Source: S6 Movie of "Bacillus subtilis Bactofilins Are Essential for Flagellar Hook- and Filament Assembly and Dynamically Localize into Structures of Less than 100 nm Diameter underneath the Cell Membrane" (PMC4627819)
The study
Bactofilins are a widespread bacterial protein family implicated in cell shape and motility. The authors use gene deletions, fluorescent fusions and purified proteins to ask what BacE and BacF do in flagellum-based motility and where they are in the cell.

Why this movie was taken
It is a two-colour recording of live B. subtilis expressing YFP-BacE (a bactofilin) and FliM-CFP (a marker for flagellar basal bodies). Because CFP bleached quickly, the authors took one CFP frame and then a series of YFP frames at 200 ms intervals; the CFP signal would therefore be a still reference, not a record of FliM over time. The colours are not stated for this movie; a related overlay in the paper shows FliM-CFP in green and the YFP-bactofilin in red, so the same is likely here. Single overlay panel, 45 frames, no printed clock or scale bar. YFP may bleach during the recording.

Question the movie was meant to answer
Where is the YFP-BacE signal relative to the FliM-CFP signal, and does its position change over time?

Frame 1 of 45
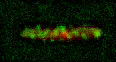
This is a rod-shaped *B. subtilis* cell, possibly two unseparated cells, that builds flagella at many sites along its flanks. Each flagellum is anchored by a basal body spanning the membrane. FliM forms part of the cytoplasmic C-ring beneath it, where stator-driven torque is received and CheY-P binding switches the direction of rotation, so FliM-CFP marks basal bodies, including ones still being assembled. Bactofilins in other bacteria polymerise without nucleotides into filaments, typically at the membrane [PMC12448750]. The experiment asks whether BacE is held at basal bodies or can move relative to them.

At the start, assuming the channel assignment of the related overlay, FliM lies in several patches along the cell, with strong ones at the flank near mid-length and toward one end. BacE is concentrated in one main assembly near mid-length, beside the bright FliM patch and only partly overlapping it, over weaker signal along the whole rod. Two fainter BacE enrichments rise above that rod signal, one at the neighbouring FliM patch and one at the strong patch near the end. They could be BacE at basal bodies, but also CFP bleed-through or a thicker part of the cell. Most other FliM patches have no clear BacE focus. Adjacency at this resolution does not show binding, and one frame cannot tell whether BacE is anchored or mobile.

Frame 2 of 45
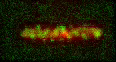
The main BacE assembly stays in place over this step, nominally 200 ms. It keeps its position near mid-length, beside the bright FliM patch and only partly overlapping it, with no resolvable shift, split or new focus. A freely diffusing cytoplasmic protein of this size would typically spread about a micrometre in that time, so BacE in the focus is probably held in a large or membrane-associated assembly. One interval cannot exclude slow movement or exchange of subunits within it, and the fine detail is so similar that video compression may be hiding small changes.

The BacE channel brightens along the whole rod, but also in the surrounding medium, so this is best read as a signal or display-level change rather than recruitment or synthesis, which is far too slow. The FliM pattern is unchanged, as expected of a still reference, and says nothing about whether the basal bodies themselves stayed put.

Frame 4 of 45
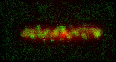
BacE's main assembly stays at mid-length over these nominal 400 ms, but its brightest part seems to wander locally. It first lies closer to the flank carrying the bright FliM patch, with more overlap, then lies deeper across the cell and away from that patch, ending slightly to one side of where it began. These displacements are only a fraction of the cell width and partly reverse, so they suggest jitter rather than directed travel. The fixed FliM pattern provides a reference, although focus noise or a few YFP molecules blinking could shift the apparent centre in the same way.

If the movement is real, a large BacE assembly is probably loosely confined rather than rigidly locked to one basal body. The earlier "stays in place" therefore holds for the region, not necessarily for its exact position. The surrounding medium has dimmed again, supporting a display-level explanation for the earlier brightening. No BacE focus forms at the other FliM patches.

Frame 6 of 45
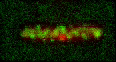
BacE's main assembly now shifts across the cell, away from the bright mid-length FliM patch and toward the opposite flank. It holds nearly still for the first nominal 200 ms, with some overlap at the FliM edge, then moves in the next step and loses most of that overlap. Its position along the cell hardly changes. The faint BacE outline of the rod does not shift with it, which argues against whole-cell drift or a channel offset and makes real movement more likely than the earlier note allowed.

The step is roughly a quarter of the cell width, about 0.2 µm for a cell 0.9 µm wide. That would suit a large assembly diffusing along or near the membrane, and travel around the circumference would look like this in projection. One assembly dimming as another brightens could also mimic it. Either way, this BacE focus is probably not fixed to that basal body, although the still FliM image cannot show whether the basal body itself moved.

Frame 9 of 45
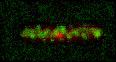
BacE's main assembly now moves along the cell as well as across it, and it reverses direction. It first shifts toward the end carrying the strong FliM patch, lying partly over a small FliM spot beside it. Over the next two nominal 200 ms steps it moves back past its starting point, ending against another FliM patch on the other side and slightly farther from the flank it had approached. This weakens purely circumferential travel as an explanation.

Against the cell width, the steps are probably 0.1–0.4 µm, the last one the largest. Treated as diffusion, that is roughly 0.1 µm²/s, several times slower than a typical soluble *B. subtilis* enzyme [about 0.6 µm²/s, PMC8414670] and plausible for a large or membrane-associated assembly. The reversal gives no sign of directed transport. BacE's contacts with FliM patches are brief and could be chance overlap. Unresolved assemblies changing in brightness or depth could contribute to the apparent movement.

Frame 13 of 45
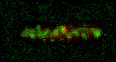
BacE's main assembly crosses back to the flank carrying the bright mid-length FliM patch, then stays around that patch without settling on it. The crossing takes one nominal 200 ms step and leaves little signal at the old site, so the focus appears to relocate rather than spread. Over the next three steps, BacE alternates between the two sides of the FliM patch along the cell axis, overlapping it partly each time.

The crossing covers nearly half the cell width, about 0.4 µm, or 0.2 µm²/s if treated alone as diffusion. Averaged over all four steps the estimate is about 0.1 µm²/s, the same as before. The return within a second of leaving supports confined, undirected movement. Staying beside FliM for about 600 ms is the longest contact since the assembly left this patch, and could reflect weak, transient association or chance confinement. The near-repeated positions also fit two nearby BacE assemblies alternating in brightness, which this resolution cannot exclude.

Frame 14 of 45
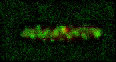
BacE's main assembly pauses, holding its place beside the bright mid-length FliM patch, with the same partial overlap on one side and no resolvable shift along or across the cell. It also held nearly still for one step before its first large move across the cell, so its motion looks uneven, with short pauses between larger displacements.

At a steady 0.1 µm²/s, an assembly would typically move about 0.3 µm in a nominal 200 ms, and this one moved less than 0.05 µm. So small a displacement would be uncommon, though one step cannot rule it out. Slower average diffusion, or brief trapping by the membrane, the cell wall machinery or FliM-containing structures, would fit better, but none of these is shown. Compression could also hide a small shift. BacE's brightness in the focus does not change, so nothing suggests recruitment or loss. Only the FliM image and the surrounding medium look brighter, which for a still reference is a display change.

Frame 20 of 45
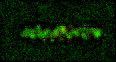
BacE's main assembly keeps moving around the bright mid-length FliM patch, so the pause was short. It first moves inward from the flank and brightens, then steps back onto the patch and becomes much fainter. After holding there for one step it slips to the patch's other side along the cell, and ends over the patch again with a faint signal. These positions are too varied for two fixed BacE assemblies alternating in brightness, which weakens that alternative.

Staying this close for another nominal 1.2 s strengthens the case for confinement, perhaps by weak, reversible association with the basal body or by a shared membrane region, but FliM's single reference image cannot distinguish these.

BacE along the rod brightens and dims in the same frames as the focus. In the step back onto the patch the focus loses a little over 40% and the rod nearly as much, so a change in excitation, focal plane or display accounts for most of it, without needing blinking or disassembly. The slower decline of both is consistent with YFP bleaching. The fainter focus also makes its final position less certain.

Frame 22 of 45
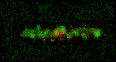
BacE's main assembly leaves the flank and regains its brightness, so the earlier fading was not simply irreversible bleaching, and lasting disassembly is unlikely. It first moves inward off the bright mid-length FliM patch while still faint, then in the next nominal 200 ms shifts along the cell toward the neighbouring FliM patch and becomes much brighter near the cell's midline. Each step is probably 0.2–0.3 µm, in line with the earlier diffusion estimates.

BacE along the rod brightens in the same step, by roughly 40–50% against about 65% for the focus. Most of the recovery is therefore shared by the whole cell and probably reflects excitation, focal plane or display, with at most a modest extra gain in the focus itself. Recruitment is not needed to explain it, and new synthesis is too slow. BacE's departure from FliM again suggests that any association there is brief.

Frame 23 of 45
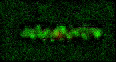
BacE's main assembly stays near the cell's midline beside the bright mid-length FliM patch, but loses its recovered brightness within one nominal 200 ms step. The focus moves only about 0.1 µm, slightly toward the opposite flank, and stays as compact as before. BacE in it has therefore not dispersed into the surrounding cell.

BacE fades along the rest of the rod at least as strongly as in the focus, which points to a drop in excitation, focal plane or display level affecting the whole cell, rather than disassembly or blinking of this one structure. The preceding recovery was shared with the rod in the same way, so both look like frame-to-frame variation in the recording and say little about the state of the assembly.

FliM keeps the same pattern but looks brighter, as does the medium. For a still reference, this is a display change, not basal-body assembly. The frame therefore adds little about whether BacE associates with FliM.

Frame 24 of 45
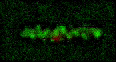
BacE's main assembly reaches the flank opposite the bright mid-length FliM patch, losing nearly all overlap with it. From near the midline it moves mostly across the cell and slightly along it, by about 0.3 µm in one nominal 200 ms step, within the range of its earlier undirected moves. It arrives as a single compact focus with little left at the old site, so relocation is likelier than a second assembly becoming brighter there.

The focus does not regain its brightness. It dims slightly further, and the rod dims by about the same fraction, so nothing separates the assembly's behaviour from the cell-wide fading.

BacE now abuts a small FliM spot that is weak but clearly brighter than the background noise. The focus extends beyond the main FliM outline here, yet it lies within the outline that BacE itself gave the rod in earlier frames. It is therefore at the cell margin, where a membrane-associated assembly is expected, and the FliM outline is simply narrower on this flank. The rod has not shifted since the first frames, although a shift between the CFP exposure and the YFP series, or a small channel offset, still makes fine overlap unreliable.

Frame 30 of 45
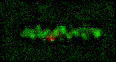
BacE's main assembly now stays at the flank opposite the bright mid-length FliM patch and slides along it, passing from one side of the small FliM spot to the other. It holds for the first nominal 400 ms, shifts over the next two steps, and then settles around the spot. Its net displacement is about 0.4 µm in 1.2 s. Step by step, this corresponds to only about 0.02 µm²/s if treated as diffusion, against about 0.06 for the frames before. A quiet stretch this long can still arise by chance in such a wandering path, so a change in mobility is possible but not established.

BacE's lingering here weakens the case for the bright FliM patch as its special site of confinement. Slow movement along a flank fits membrane association, perhaps with transient trapping, though an assembly deeper in the cell could project there too. BacE's overlap with the small FliM spot does not show binding, because that image is reused and any movement of the basal body since would be hidden.

BacE brightens, fades and recovers without lasting loss, and the rod does so in the same frames, so most of this variation belongs to the recording rather than to the assembly.

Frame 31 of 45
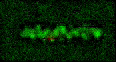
BacE's main assembly holds its place at the flank opposite the bright mid-length FliM patch but loses much of its signal within one nominal 200 ms step. A compact remnant persists beside the small FliM spot. The part overlapping that spot and the inward extension fade more, so the slight apparent shift of the centre need not be movement.

No comparable BacE focus appears elsewhere, so the assembly has probably not jumped away. BacE also weakens along the nearby rod, which argues against the focus simply dispersing into the surrounding cell and favours a shared drop in excitation, focus or display level, perhaps with blinking or a small depth change. The medium brightens, as it did in the earlier sudden dimming, which again suggests a display contribution. Bleaching cannot be excluded without seeing whether the signal returns.

Staying here extends the slow phase and modestly supports transient trapping, but still shows no binding to FliM.

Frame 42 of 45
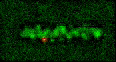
BacE's main assembly wanders back and forth along the same flank, leaving and revisiting the small FliM spot. It first drifts about 0.3 µm away, toward the cell end opposite the strong FliM patch, then returns in one nominal 200 ms step and stays close to the spot for about 400 ms. It leaves again in a single jump of about 0.4 µm and spends the remaining 1 s shifting around the new site, ending about 0.5 µm from where it began. Any trapping at the spot was therefore brief.

The single steps correspond to about 0.03–0.04 µm²/s if treated as diffusion, between the quiet stretch and the faster early movement. The mixture of small shifts and a large jump, with a return in between, does not look like steady transport. BacE is now well away from the mid-length FliM patch, so the earlier idea of confinement to that region looks wrong beyond a few seconds.

BacE flickers and ends bright and compact, which argues against bleaching or lasting disassembly as the cause of the earlier dimming. The rod is now too faint to test well whether it flickers with the focus. The focus lies just outside the FliM outline but at the edge of BacE's own earlier outline of the rod, so it is at the cell margin. That shows neither exclusion from basal bodies nor binding to them.

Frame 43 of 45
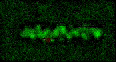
BacE's main assembly reverses along the flank, moving back toward the small FliM spot it had left and losing most of its brightness in the same nominal 200 ms step. Little BacE signal remains at the previous site, and the weaker focus lies about a third of a cell width away, so relocation is likelier than dimming in place, though the faint signal makes its centre less certain.

The step is about 0.3 µm, or 0.1 µm²/s if treated alone as diffusion, so large steps still occur on this flank and the assembly has not become permanently slow here.

The reversal, like the earlier return to the spot, favours undirected motion near the membrane over steady transport. BacE nears the small FliM spot with slight overlap at most, so recapture there is not shown. The abrupt fading resembles the earlier drops that the whole rod shared, but the rod is now too faint to check, so a depth change or blur from movement during the exposure also remains possible. Disassembly cannot be judged from one frame.

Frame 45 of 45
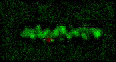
BacE's main assembly slows at the flank and partly recovers its brightness, so the preceding fading was not complete disassembly. Over the first nominal 400 ms it brightens, then dims a little, while shifting less than 0.1 µm toward the small FliM spot until its rim slightly overlaps it. The shift is too small to separate from a change in the focus's shape or intensity, so this is best read as another short pause, perhaps transient trapping, and the slight overlap does not show recapture by a basal body.

Across the nominal 9 s, BacE has visited both flanks, reversed repeatedly and lingered at several places without staying with any FliM patch. Its steps average to about 0.05 µm²/s, with no whole-cell drift to account for them. That best fits a large, probably membrane-associated assembly moving irregularly and without direction, rather than a fixed basal-body component. FliM's single image cannot show whether basal bodies moved, but in other work about 95% of *B. subtilis* FliM foci are stationary [PMC12153297], so most of the relative movement is probably BacE's. Brief binding remains possible, and one cell cannot show how general this is.

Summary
*B. subtilis* anchors its many flagella in basal bodies, whose cytoplasmic C-ring contains FliM. Bactofilins elsewhere form polymer scaffolds. Here BacE forms one dominant focus that moves through a cell with many FliM patches. At 0 s it lies near mid-length, partly overlapping a bright FliM patch. By a nominal 1.6 s it has moved across and along the cell. It returns to that patch at 1.8 s, wanders around it until about 3.8 s, and lies near the midline at 4.2 s. It reaches the opposite flank at 4.6 s and slides along it past a small FliM spot by 5.8 s. It then wanders back and forth along that flank, returning to the spot and leaving it again in a 0.4 µm jump, and ends there at 8.8 s, about 1.3 µm from its start if the cell is 0.9 µm wide. Pauses, reversals and single steps of up to 0.4 µm, averaging about 0.05 µm²/s, suggest a large, probably membrane-associated assembly moving without steady direction. Its flicker is largely shared with the rod, so it mostly reflects the recording. The rod signal nearly disappears, consistent with bleaching.

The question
BacE's main focus is not consistently located at FliM patches, and its position clearly changes. It partly overlaps the bright mid-length patch in frame 1, has left it by frame 6, returns to it in frames 10–20, lies inward of it in frame 22, and is at the opposite flank in frames 30 and 45. The movie answers clearly that BacE moves, and the cell itself does not drift, but it only partly shows how BacE relates to basal bodies. FliM is a single earlier image. In other work about 95% of *B. subtilis* FliM foci are stationary [PMC12153297], and in the paper's YFP-FliG movie, another C-ring marker, foci mostly stay in place, so the movement is probably BacE's own. Two weak, stationary BacE enrichments do coincide with FliM patches, which could be BacE at basal bodies or CFP bleed-through. Channel offset and limited resolution make brief overlap uninformative. Transient association remains possible, and one cell cannot establish generality.

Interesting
1. BacE alternates between pauses and larger steps: about 30% of steps are shorter than 0.08 µm, more than the roughly 14–23% expected from one constant diffusion rate. Steps are also smaller after it reaches the second flank, although the quietest stretch (frames 24–31) could be chance. This could mean transient trapping by the membrane or cell wall machinery. Confidence is moderate to low. Faster single-particle tracking with membrane and wall-synthesis markers, with and without their inhibitors, could test it.

2. The focus keeps about a third of its starting brightness while the rod-wide BacE signal falls to near nothing (compare frames 1 and 45). Subunits may exchange slowly with the dispersed pool, although autofluorescence bleaching, the display threshold or several unbleached molecules in the focus could explain this. Confidence is low. FRAP of the focus, with an unlabelled control strain, would measure exchange.

3. One mobile BacE focus dominates despite many FliM patches, alongside fainter stationary signal at two of them. BacE may have a mobile pool and a small basal-body-associated pool, perhaps serving only some basal bodies during assembly. I am fairly sure of the mismatch for the main focus, but not of the second pool. Simultaneous imaging with a photostable FliM fusion and a CFP-only bleed-through control, across many cells and flagellar assembly mutants, could test this.

